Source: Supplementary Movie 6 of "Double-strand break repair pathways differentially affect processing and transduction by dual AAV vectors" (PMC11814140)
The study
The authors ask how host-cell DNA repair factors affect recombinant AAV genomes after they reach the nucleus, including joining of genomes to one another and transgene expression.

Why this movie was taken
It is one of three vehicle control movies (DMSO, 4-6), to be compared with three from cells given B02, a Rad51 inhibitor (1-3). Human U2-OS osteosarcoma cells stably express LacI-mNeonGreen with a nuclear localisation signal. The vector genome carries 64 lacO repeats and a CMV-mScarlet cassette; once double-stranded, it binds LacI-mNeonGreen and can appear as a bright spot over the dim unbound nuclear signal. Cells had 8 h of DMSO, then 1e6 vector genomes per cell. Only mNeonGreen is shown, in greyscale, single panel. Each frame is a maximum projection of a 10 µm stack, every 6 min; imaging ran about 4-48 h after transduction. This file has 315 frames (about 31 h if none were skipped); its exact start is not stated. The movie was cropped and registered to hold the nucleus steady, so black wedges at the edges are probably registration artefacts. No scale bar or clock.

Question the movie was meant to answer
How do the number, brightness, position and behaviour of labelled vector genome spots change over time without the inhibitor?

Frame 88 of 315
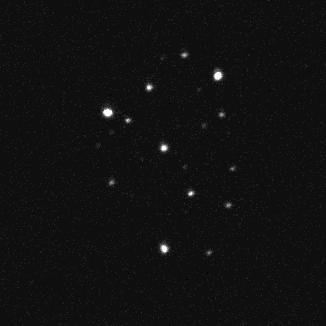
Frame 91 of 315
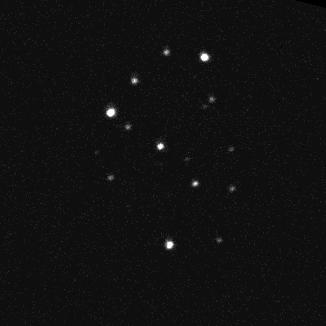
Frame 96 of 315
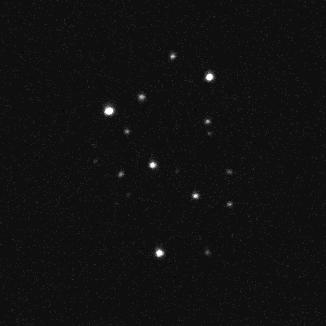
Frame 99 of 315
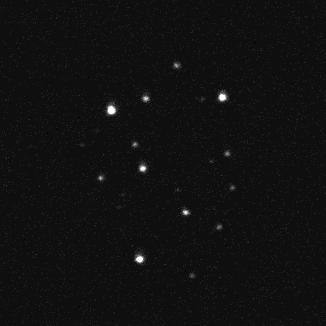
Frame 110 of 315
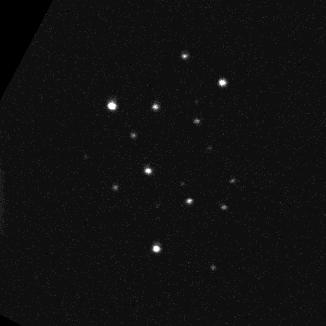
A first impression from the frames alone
Contacts become lasting only late, with two in quick succession at one locus. Seen: most close contacts before about frame 120 reopen. Three later ones, near frames 195, 234 and 243, do not visibly reopen, and the last two occur at the same marginal locus within about an hour. The final merged spot carried close to its parts' summed signal. Inference: genome ends, bridging proteins or chromatin may become more adhesive with time, or these two loci may act as hubs, as clustering or homology-directed joining would require. Three events could be chance, and dimmer partners are harder to resolve again.

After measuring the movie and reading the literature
Vector genome spots fuse early and late
In one living nucleus labelled gene-therapy vector genomes met and stayed together early as well as late (two of the three best-supported lasting unions came before the late period), and the authors had already told reviewers that contacts either split again or merge for good.

The test the finding most needs, contact lifetime against time across movies, could not be completed: automatic scoring failed in the brighter movies. What can be said comes from hand-scored contacts in this movie and two others.

In this control nucleus the vector genomes are separate spots that brighten, wander and sometimes meet. The first reader saw early meetings come apart and three late ones last, two at one locus, and suggested that genomes grow stickier or that bright loci act as hubs.

The late events can be seen, but only one is well supported. At frame 243 a spot joins the bottom locus, stays as a doublet whose axis turns, and adds about its own signal: 4230 becomes 5312, against about 5570 for the parts, while a neighbouring locus barely changes. A planted partner that bright would nearly always have been seen had it left. The unions at 195 and 234 involve dim partners. Planted spots of that brightness were mostly missed within 8 pixels, and the flux rise at 234 nearly disappears against the top-right locus. These two rest largely on shape.

The claim of timing fails as worded. The top-right locus absorbs a neighbour at frames 76-79 and none leaves through 138. A right-hand pair touches and parts twice, then unites near 139 and stays one spot for about nine hours. So two of three well-supported lasting unions are not late. The evidence at 139 is not perfect: the signal is a little below the expected sum, and a dim third spot nearby made automatic scoring report a reopening. Lasting unions outside the late period also appear in both other movies examined closely, one control and one with inhibitor. Three movies were not scored.

Separate loci never kept their separation within 5 pixels over 45 frames in 83 windows, so a long union is unlikely to be overlap in projection. A modest change of adhesiveness with time is neither shown nor excluded. The hub idea is untested.

The phenomenon is already the authors'. They report foci fusing and told reviewers that contacting foci either split again or merge irreversibly, which they read as covalent joining. Figures 3 and 4 plot no contact lifetimes, and five searches found no such measurement.

What is left is a small, uncertain detail: three composite spots in two movies stay elongated or lobed for hours after joining. Whether one DNA molecule, a protein bridge or shared chromatin holds them cannot be told from one projected colour.

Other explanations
1. Chance overlap in projection. For: maximum projection, no depth. Against: 0 of 83 control windows stayed within 5 px over 45 frames, and the frame-243 doublet rotates. About 0.05 at 243, 0.1 at 79 and 139, 0.2 at the weaker events.
2. Partner fades or is hidden beside a bright host. For: loci fade, free LacI-mNG is depleted, planted dim partners mostly missed at 8 px; at 234 the flux rise nearly vanishes against TR. Against at 243: flux sum and planted-partner test. About 0.05 at 243, 0.15 at 139, 0.3 at 195, 230 and 234.
3. Contacts more adhesive with time. For: all 4 late contacts noted seem to last, against roughly 2 of 6-7 early. Against: lasting unions at 79 and 139 and in movies 2 and 4; hand-picked contacts; 3 of the 4 late ones weak. About 0.15, untested.
4. L and Bot as hubs. For: Bot appears to gain two partners in about an hour. Against: one of the two is weak; TR and modest spots also fuse; no encounter-rate control. About 0.15, untested.
5. Registration artefact. Against: no duplicate frames, and events remain after re-registration on the spots. Below 0.03.

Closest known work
PMC11814140 (source paper; opened, checks, with its reviewer file): the nearest known and the only paper opened. Same movies, same transient and irreversible contacts, same concatenation reading. Left over: only the timing and hub claims, of which the first fails as worded and the second is untested, and the doublet phase.
Search abstracts only, not opened: PMC8877148 (Marek's disease virus genomes labelled by TetO/TetR in living cells), PMC8776997 (lacO plasmid and GFP-LacI, nuclear entry at telophase), PMC2765622 (AAV genomes forming circles and concatemers by host repair). Five title-and-abstract searches showed no measurement of AAV focus contact lifetime; older AAV imaging outside this open collection may exist.

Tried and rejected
Automatic tracking with start/end scoring fragmented tracks and made false satellites beside saturated spots, especially in movies 1-3, so no rates. Contact scoring in re-registered coordinates recovered the right-hand pair (with a reopening call at 144 that I overruled by eye) and frame 243, and missed the dim events. Raw-frame following jumped loci (a check after 214, a check after 83) and was replaced. Bot flux before 181 invalid because following was lost; the frame-234 partner's flux (71, SD 224) was not usable. No significance test: contacts were hand-picked. Tests needed but impossible here: depth, two colours, contact lifetime by encounter rate, junction sequencing.

